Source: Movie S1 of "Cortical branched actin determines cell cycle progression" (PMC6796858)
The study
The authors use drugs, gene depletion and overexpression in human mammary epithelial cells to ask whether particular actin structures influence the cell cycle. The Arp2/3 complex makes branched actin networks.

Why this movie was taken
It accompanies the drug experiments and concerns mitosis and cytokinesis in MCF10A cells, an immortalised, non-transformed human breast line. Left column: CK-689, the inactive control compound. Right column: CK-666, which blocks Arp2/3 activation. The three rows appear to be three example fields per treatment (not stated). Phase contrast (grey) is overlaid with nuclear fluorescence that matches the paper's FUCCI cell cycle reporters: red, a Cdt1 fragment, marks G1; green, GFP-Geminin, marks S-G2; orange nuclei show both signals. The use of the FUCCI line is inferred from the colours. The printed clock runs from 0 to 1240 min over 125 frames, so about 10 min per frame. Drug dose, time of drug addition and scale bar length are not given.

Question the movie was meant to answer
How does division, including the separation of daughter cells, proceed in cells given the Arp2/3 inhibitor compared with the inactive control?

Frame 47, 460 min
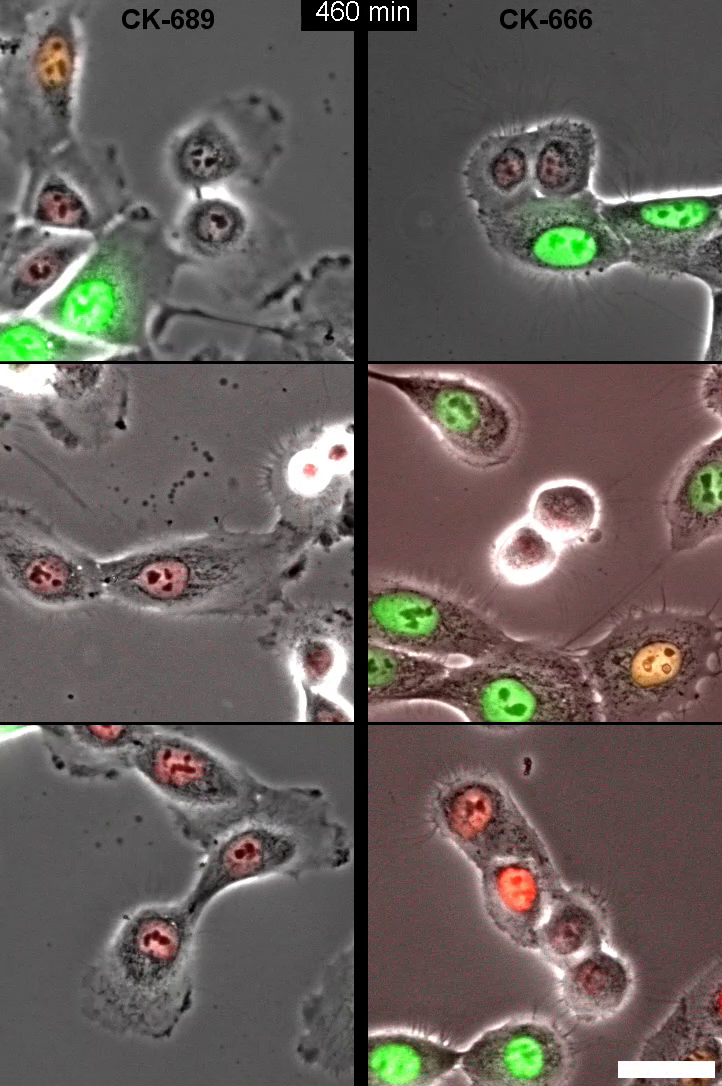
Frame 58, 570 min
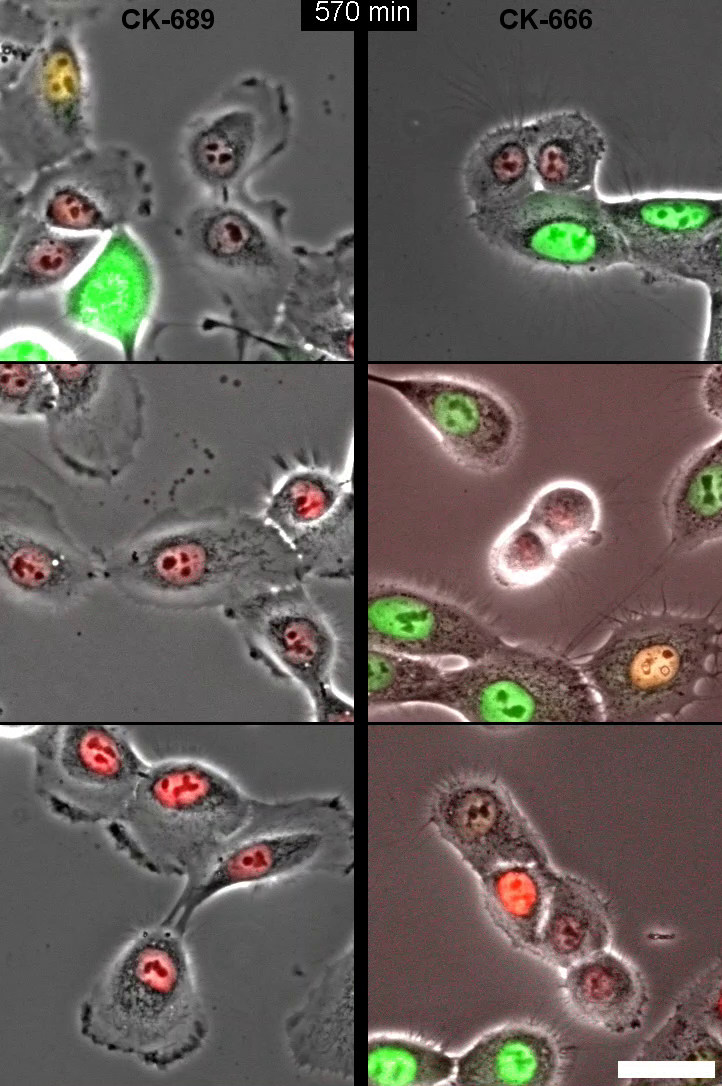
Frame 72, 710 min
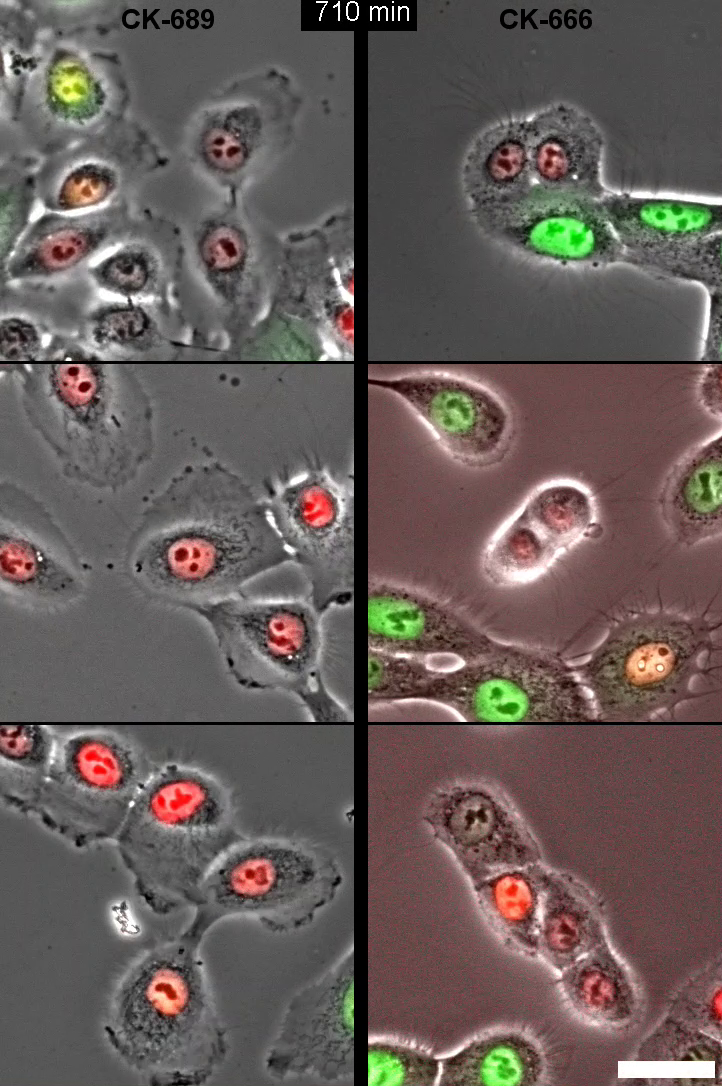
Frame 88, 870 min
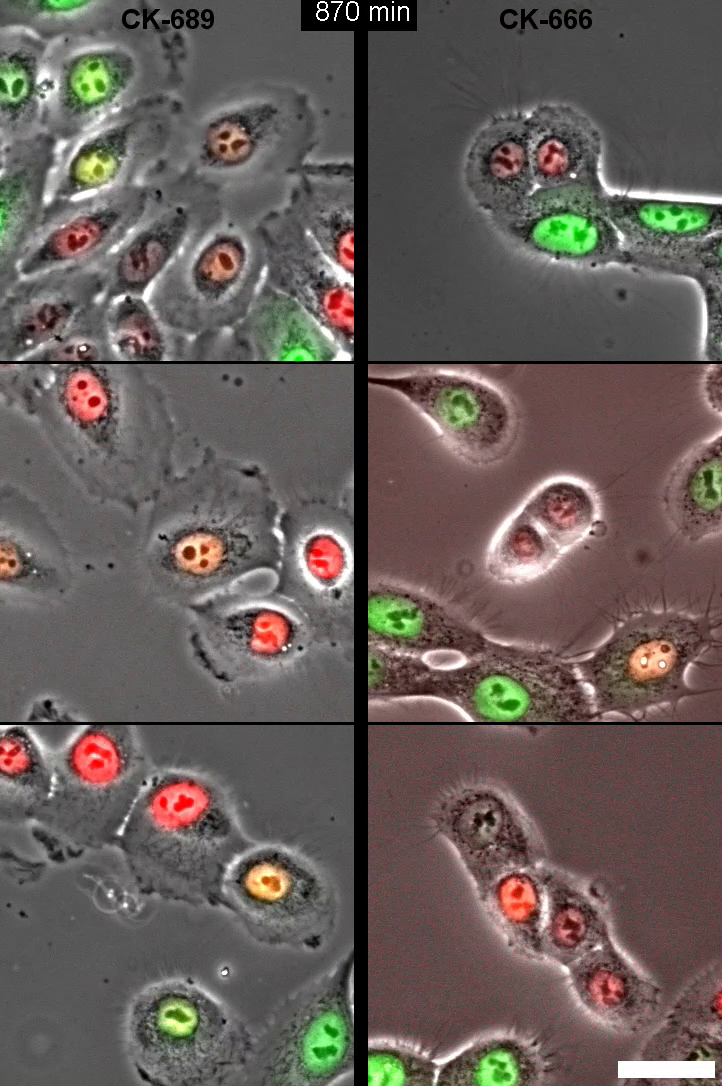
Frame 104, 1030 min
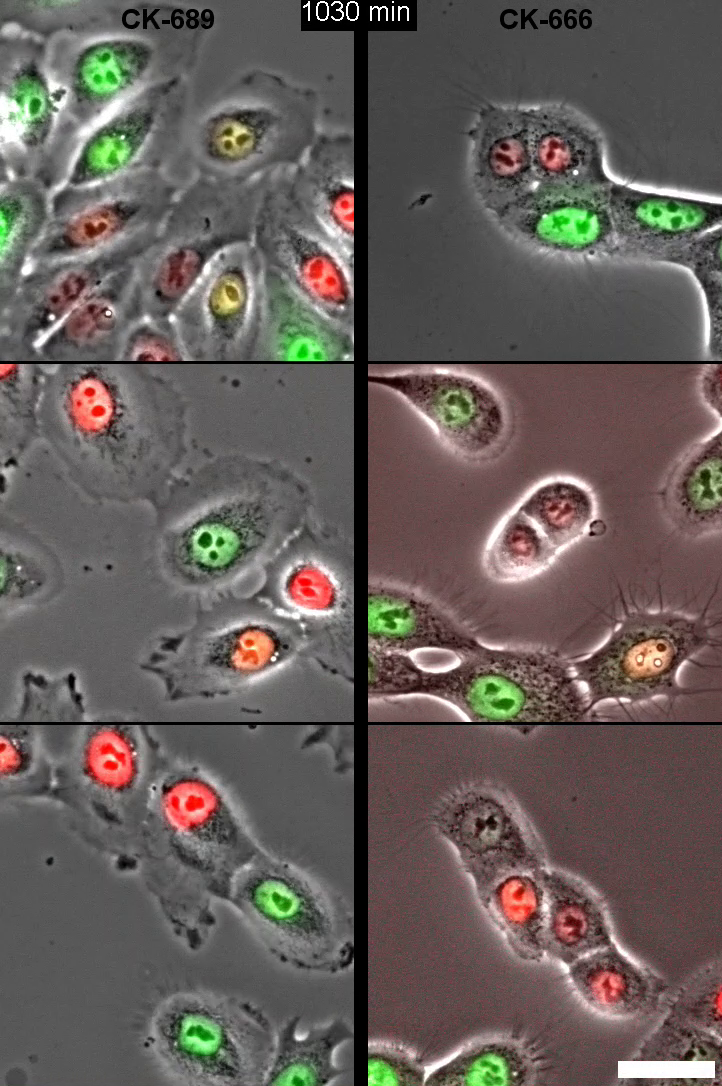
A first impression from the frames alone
After one mitosis per treated field, no visible S-G2 cell divides, and some lose GFP-Geminin without mitosis. Seen: one CK-666 cell per field divides by about 320 min. The remaining visible Geminin-positive cells then do not round for about 15 h, while several control neighbours divide. The elongated cell touching the S-G2 neighbour of the top pair loses most of its nuclear Geminin late on, without rounding or gaining Cdt1 reporter, while the cell beside it stays bright. Known: early APC/C-Cdh1 activation can remove Geminin in G2 cells that exit the cycle undivided. Inference: CK-666 may also stall S-G2, with only cells already committed at drug addition dividing. A G1 brake alone would not explain this. Reduced synthesis, toxicity and field selection remain possible.

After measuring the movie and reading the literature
Drug-treated cells stall after starting DNA replication
In three selected fields given the Arp2/3 inhibitor, none of 8 followed neighbours carrying the S-G2 marker divided in about 20 hours and 1 of 8 clearly lost the marker without dividing, but the paper's own DNA-content data argue that most treated cells do finish this stage.

What cannot be shown comes first. The movie has three selected fields per drug, aligned to cytokinesis, with no stated dose or time of drug addition. The paper's population test goes against a general stall: by 24 h of CK-666 about 94% of cells are in G1 and few in S or G2/M.

Within the fields shown, the observation is sound. Of 8 followed Geminin-positive neighbours in CK-666, 0 rounded or divided in 20.7 h; three touch a crop edge. In the controls 5 of 5 followed to an outcome divided. About four further control cells were not scored; even if none divided, the difference remains, p = 0.029, though cells in shared fields are not independent. Untreated S-G2 in the paper lasts about 10 to under 19 h depending on growth factor, so these 8 are outside it.

Geminin loss without mitosis is clear in 1 of 8. The elongated nucleus loses about two thirds of its signal, with a late half-life near 3.4 h, no Cdt1 gain and no change of focus. Display clipping made the stable neighbour doubtful, so I measured unclipped signal: the neighbour stays level in nucleus and cytoplasm while the fading cell falls in both. Five other cells fade slowly; there, lower reporter synthesis or bleaching is likelier, since a double-positive cell loses both colours.

The inference that only cells committed at drug addition divide fails, because one early mitosis per field is built in. I infer a broad halt in these fields: the double-positive cell and 0 of 6 daughters also fail to progress, against 6 of 6 central control daughters. Against this, some control neighbours' daughters stay red for 13-15 h, and one dims without turning green.

Cause and mechanism are untested. The paper reports p21 up and pRB down with CK-666, and assigns the arrest to G1. Its near-unchanged phase fractions at 8 h leave a slowed or delayed effect open.

The nearest opened paper, PMC9907832, reports almost no mitotic cells after 1.5 days of CK666 in other lines. G2 exit undivided is known after DNA damage; actin drugs do not stop G2-M in N2A or CHO cells. What is left as new is the live fate of 8 MCF10A cells. Scoring every Geminin-positive cell in unselected recordings would settle it.

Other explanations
1. Field selection. For: '3 examples of mitosis', 'registered with respect to cytokinesis', so one early mitosis per field is built in and clock 0 is not drug addition. Against: controls chosen the same way, and their neighbours divide 5 of 5. About 0.2 as the whole cause.
2. Dose toxicity, off-target effect or drug plus light. For: motility and all cycle states freeze; movie dose unstated. Against: no visible death; population arrest reversible and non-senescent (Fig. S3b,c). Not excluded; overlaps with the best explanation.
3. Early APC/C-Cdh1 activation (G2 exit) in the 1 fading cell. For: cell-specific loss of nuclear and cytoplasmic Geminin with a stable neighbour. Against: slow (half-life about 3.4 h v 1-3 frames at mitosis), incomplete, no Cdt1 rise by the end although daughters of mitoses gain Cdt1 within about 1-2 h. About 0.3.
4. Reduced reporter synthesis or bleaching. For: 5 slow fades; double-positive cell loses both colours (green 111 to 42, red 124 to 74); one treated red cell loses Cdt1 with no Geminin for about 10 h. Against bleaching: stable neighbour; another red cell rises 110 to about 147. About 0.6 for the slow fades. A control red cell also dims at the end with no green yet, so Cdt1 loss before Geminin is not drug-specific by itself.

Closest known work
Nearest: PMC9907832 (opened passages): CK666 for 1.5 days leaves NIH3T3 and B16-F1 with almost no mitotic cells and more gammaH2AX; ArpC2 knockout arrests mostly in G0/G1 through p21, and its 4n cells were mostly failed mitoses. Same target and loss of mitosis; other cells, days not hours, no live S-G2 fate. Left as new: 8 live S-G2 MCF10A cells that stay undivided for 20.7 h under CK-666.
PMC6796858 (opened, source): same cells and drug, arrest assigned to G1.
PMC10325910 (opened passages): CK-666 or WASp/N-WASp loss disturbs replication forks; more 53BP1 foci in cyclin A-positive cells.
PMC5418196 (opened passages): DNA-damaged G2 cells exit undivided through p21 and APC/C-Cdh1; RPE cells, damage.
PMC3535415 (opened passages): cytochalasin or latrunculin-treated N2A and CHO cells pass G2-M; evidence against a general actin need.
PMC9189929 (opened passages): CK-666 analogues, EdU, states G1 block.
PMC4202296 (search opening only): radiation G2 arrest as prolonged green FUCCI phase.

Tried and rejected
Frozen or repeated frames: none. Fading as focus loss: rejected, nucleus stays sharp. Fading of the elongated cell as field bleaching or clipping: rejected by unclipped nuclear and cytoplasmic signal (the script stopped with an error before the bottom field and the cytoplasm patch, so those were not measured). Near-total loss in K2_LL and the late drop in the bottom-left cell: crop-edge artefacts. 'Only cells committed at drug addition divide': rejected, alignment to cytokinesis is by construction.

